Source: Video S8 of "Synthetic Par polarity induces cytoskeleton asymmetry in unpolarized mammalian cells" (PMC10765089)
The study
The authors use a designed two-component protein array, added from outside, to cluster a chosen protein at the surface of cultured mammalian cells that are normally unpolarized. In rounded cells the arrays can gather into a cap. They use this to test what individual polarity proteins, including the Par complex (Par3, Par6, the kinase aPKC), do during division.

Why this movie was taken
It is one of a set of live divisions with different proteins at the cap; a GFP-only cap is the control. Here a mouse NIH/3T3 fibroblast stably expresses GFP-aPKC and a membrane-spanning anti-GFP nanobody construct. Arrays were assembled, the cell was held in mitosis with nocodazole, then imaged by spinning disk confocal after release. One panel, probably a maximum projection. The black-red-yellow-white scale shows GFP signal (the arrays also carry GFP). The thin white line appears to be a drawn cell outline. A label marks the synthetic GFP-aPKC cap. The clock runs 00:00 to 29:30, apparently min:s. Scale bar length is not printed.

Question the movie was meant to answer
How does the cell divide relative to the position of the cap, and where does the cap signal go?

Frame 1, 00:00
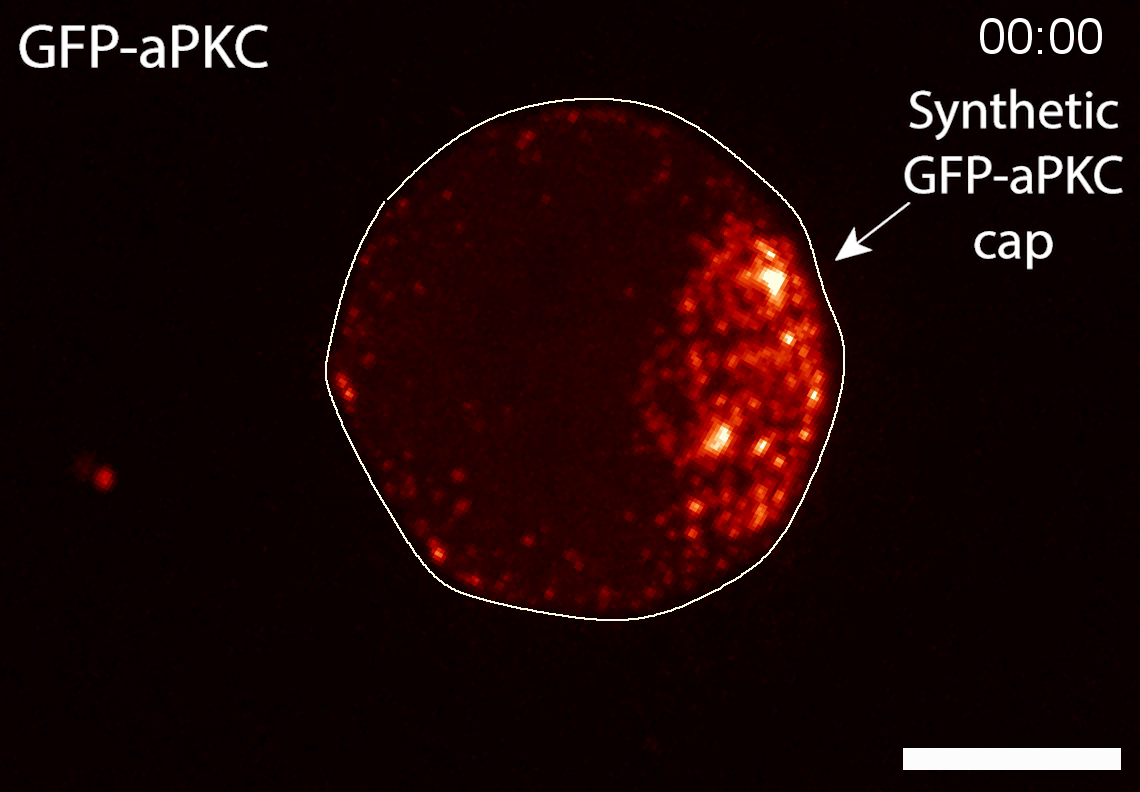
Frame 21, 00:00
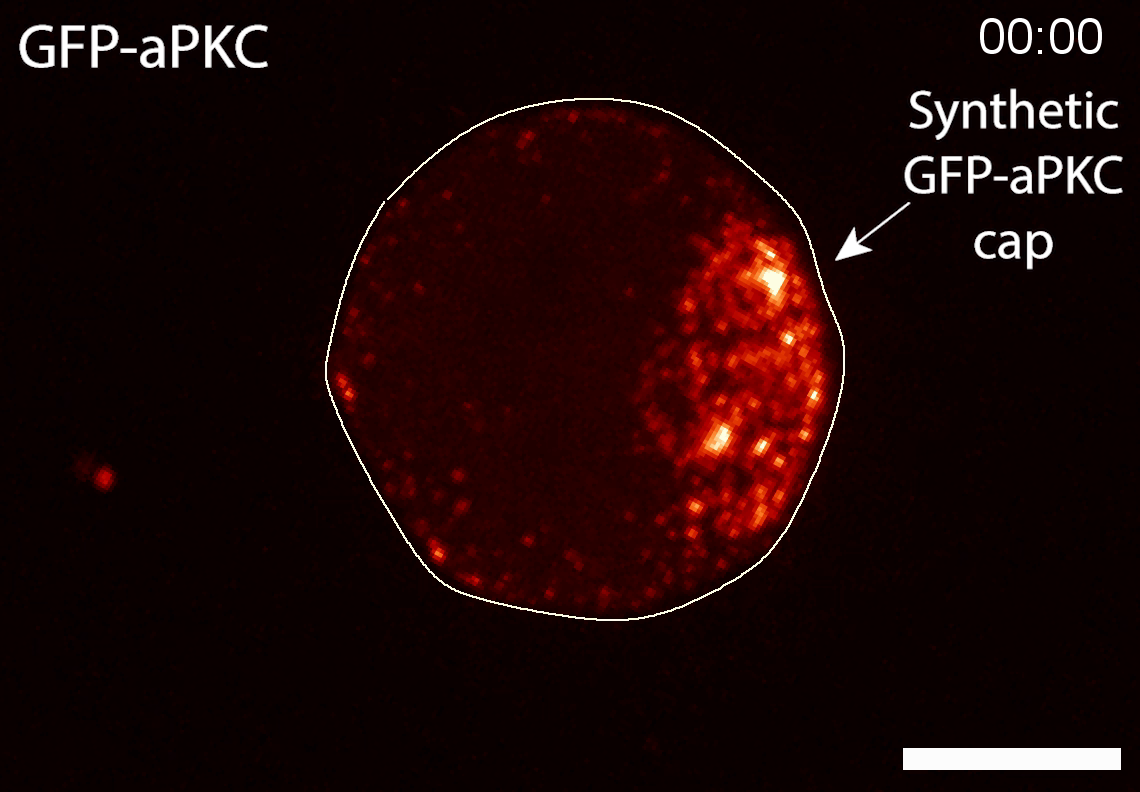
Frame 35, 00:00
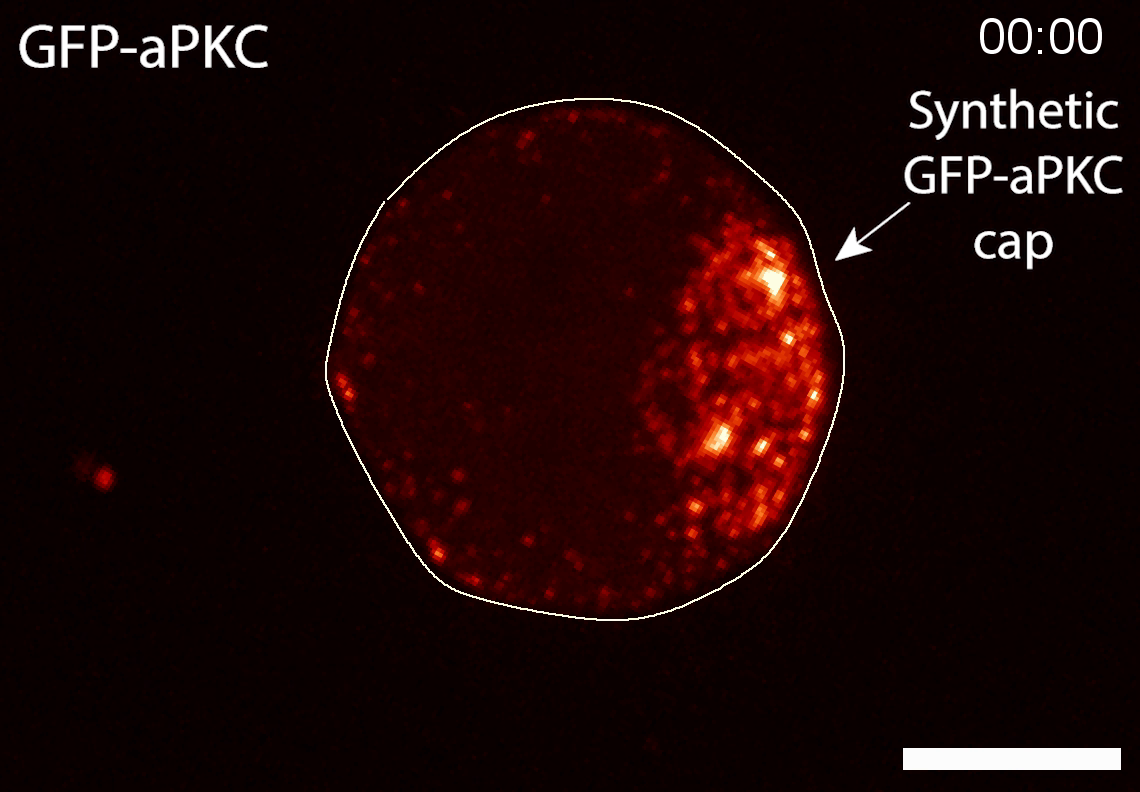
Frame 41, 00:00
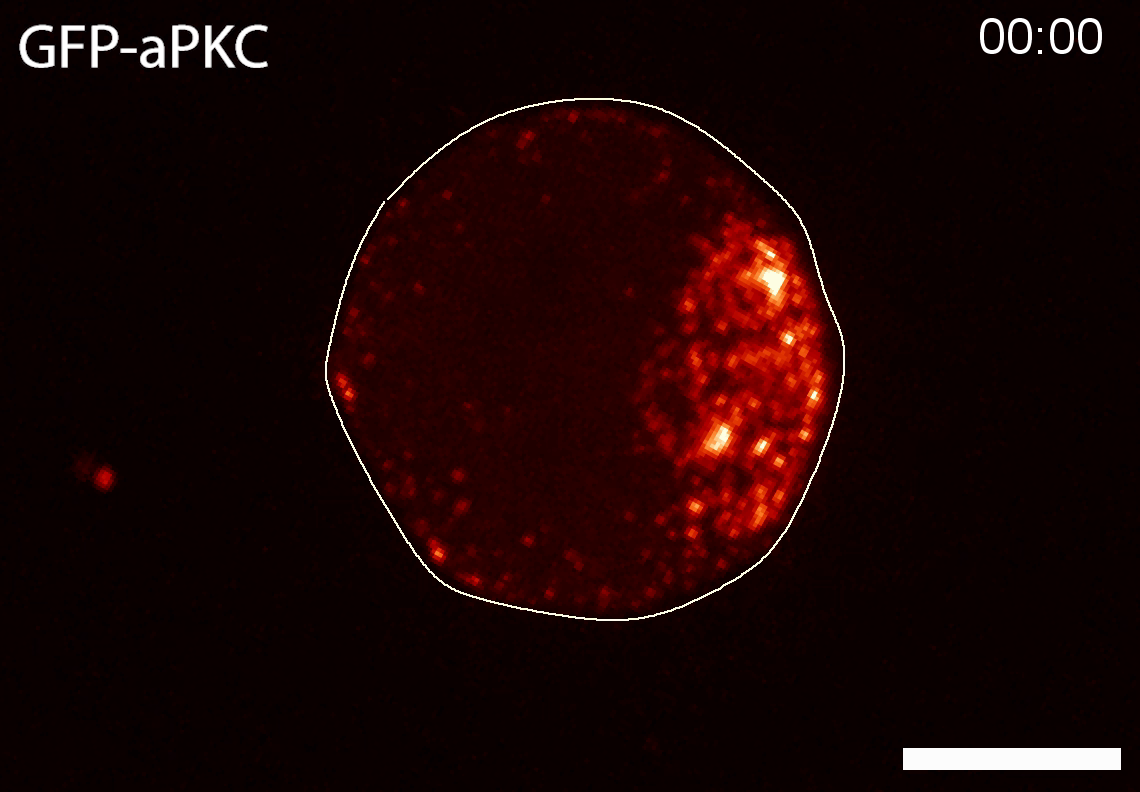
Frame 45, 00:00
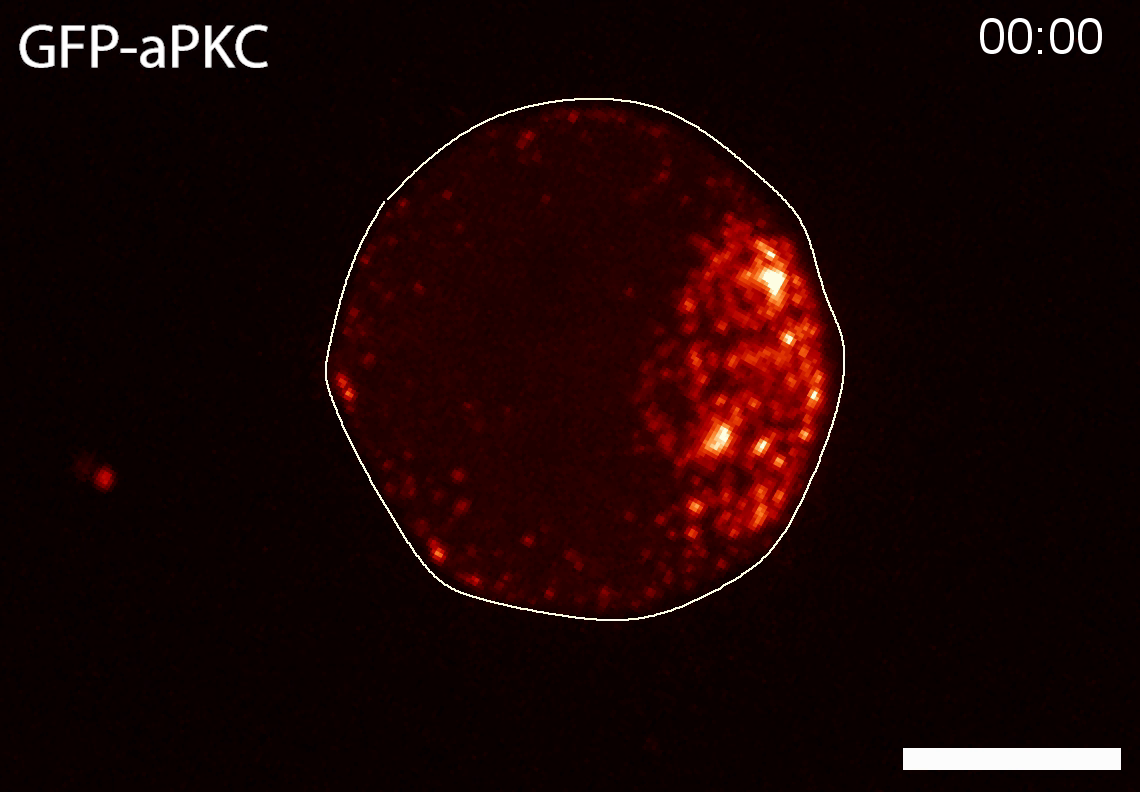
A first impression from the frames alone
The cap widens along the future division axis at nearly constant height and ends up face-on, so it may lie on the side of its daughter rather than at her pole. Seen: at 00:00 the cap is a band roughly half as wide as it is tall. Judged by eye, it widens at nearly every time point, including before elongation, while its height barely changes. By 24:35 and 29:30 it is about as wide as tall and looks like a disc. This qualifies the notes' statement that the cap does not spread. Inference: either the arrays spread along one axis, or the cell or cortex rolls and brings the cap face-on in the projection. If it rolled, the cap was inherited whole but need not sit over a spindle pole. That matters for any model in which clustered aPKC captures a pole, and it offers a simple explanation for the apparent bare pole.

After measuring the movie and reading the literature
Polarity-protein cap broadens and ends beside the pole
In one dividing cell, the man-made patch of polarity protein more than doubles in width while its height hardly changes and it briefly leaves the cell tip bare; a single flat projection cannot tell whether the patch turned toward the viewer, opened out, or did both.

The tests that would settle this, 3D cap area and the angle between cap and spindle axis, cannot be run on a single projection. So the observation stands and its cause stays open.

In one cell (1 of 1 in this movie, seven distinct images), a clustered aPKC cap on the side of a rounded fibroblast goes from band to disc. Width rises from 142 to 326 px and height by about 9%. Growth is uneven: a step in the first five minutes, little until 14:45, then most of it as the cell elongates and cleaves. A bare gap at the pole rises from 13 to 112 px at 24:35 and falls to 17 px at 29:30, so 'on the side of the daughter' fits 24:35 best.

Roll or spread? Patch tracking was tested on synthetic rolls; it saw them but the fits under-recovered the angle. In the real cell, fitted turns share one sign in four of four intervals before anaphase, and a one-sphere model keeps the cap's share of the surface nearly constant while its centre appears to tilt from 42 to 56 degrees. That favours a small tilt with cell enlargement. But rotation won the model comparison in only two of four consecutive intervals; stretching or spreading won the other two, and most fits are poor. The sphere model assumes all signal lies on one face. After 19:40 modelled area rises, so a roll alone looks insufficient, but tracking fails there (8 of 45 windows).

In four other movies, Par3 and Par6 caps also widen modestly before furrowing (2 of 2 other wild-type Par movies) and late scatter is seen in 3 of 4 (GFP by eye). A growing bare gap is seen in 1 of 3 measured: kinase-dead aPKC, not Par3 or Par6. None repeats the disc with a bare pole. Nothing here ties the effect to aPKC activity.

Figure 4D shows apparently the same cell with the same anaphase disc and bare pole, and its metaphase panel has left-side arrays missing from the movie, so the movie may be a partial projection. Figures 4, S2 and S8 were opened; Figures 5-7 and S9-S10 were not. The paper notes that caps dissolve on spreading. The nearest paper opened shows natural aPKC patches spreading to the furrow in neuroblast anaphase. What remains is one more instance in a synthetic system, and a caution that alignment judged in projection needs z data.

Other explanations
Cell or cortex roll as the main cause throughout (about 0.2): for, same-sign fitted turns, constant modelled share, rising elevation to 19:40; against, modelled area rises late, and the first interval's displacement gradient (-21 to about 0 px) is steeper than a synthetic 5-degree roll (-21 to -12).
In-membrane stretching as the main cause (about 0.15): for, x-stretch fits 4:55-19:40 best (AIC 107.9 against 117.8, but only 14 windows); against, constant modelled share before anaphase.
Projection or display effect (about 0.1): Figure 4D's metaphase panel, apparently the same cell near 0:00, shows many arrays over the left half that the movie lacks, so the movie may project fewer planes, or the panel is another time. Figure 4D shows the same disc and bare pole in anaphase, so the late result is not peculiar to the movie.
Bleaching or threshold: unlikely as the main cause; relative-threshold and percentile widths agree in direction, though fixed high thresholds do not show it.

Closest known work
PMC6524966 (Oon and Prehoda 2019, opened) is nearest: in fly neuroblasts the natural aPKC cap breaks into patches shortly after anaphase onset, which spread toward the furrow (3.9 min, mean 6.5 um, n=12). Same: aPKC patches leave a compact polar cap and reach the furrow as the cell elongates. Different, and all that is left as new: synthetic crosslinked transmembrane arrays in one fibroblast, landmarks kept to 19:40, small widening before elongation.
PMC10765089 (source, opened): Figure 4D shows the end state; S2H, caps dissolve on spreading.
PMC8490981 (opened): cortical actin clears from poles in anaphase HeLa cells; no cap.
PMC5680339 (abstract only): basally directed myosin flow clears the apical neuroblast cortex.
PMC6037482 (abstract only): light-recruited cortical NuMA pulls spindles; no cap spreading.

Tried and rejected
My first draft took the lack of leftward motion after 4:55 as evidence against a roll; allowing for centre drift and cell growth, it is not, and that argument is withdrawn. Absolute thresholds fail late because the signal dims. Outline filling failed before label masks and gaps were handled. Patch matching after 19:40 is no better than the mirrored null in most windows, so no late flow is claimed. Largest-component width is unreliable in S7, S9 and S10, whose caps are broken into few spots; in S10 even the percentile width mostly reflects spots all over the cell. S6 was viewed, not measured.

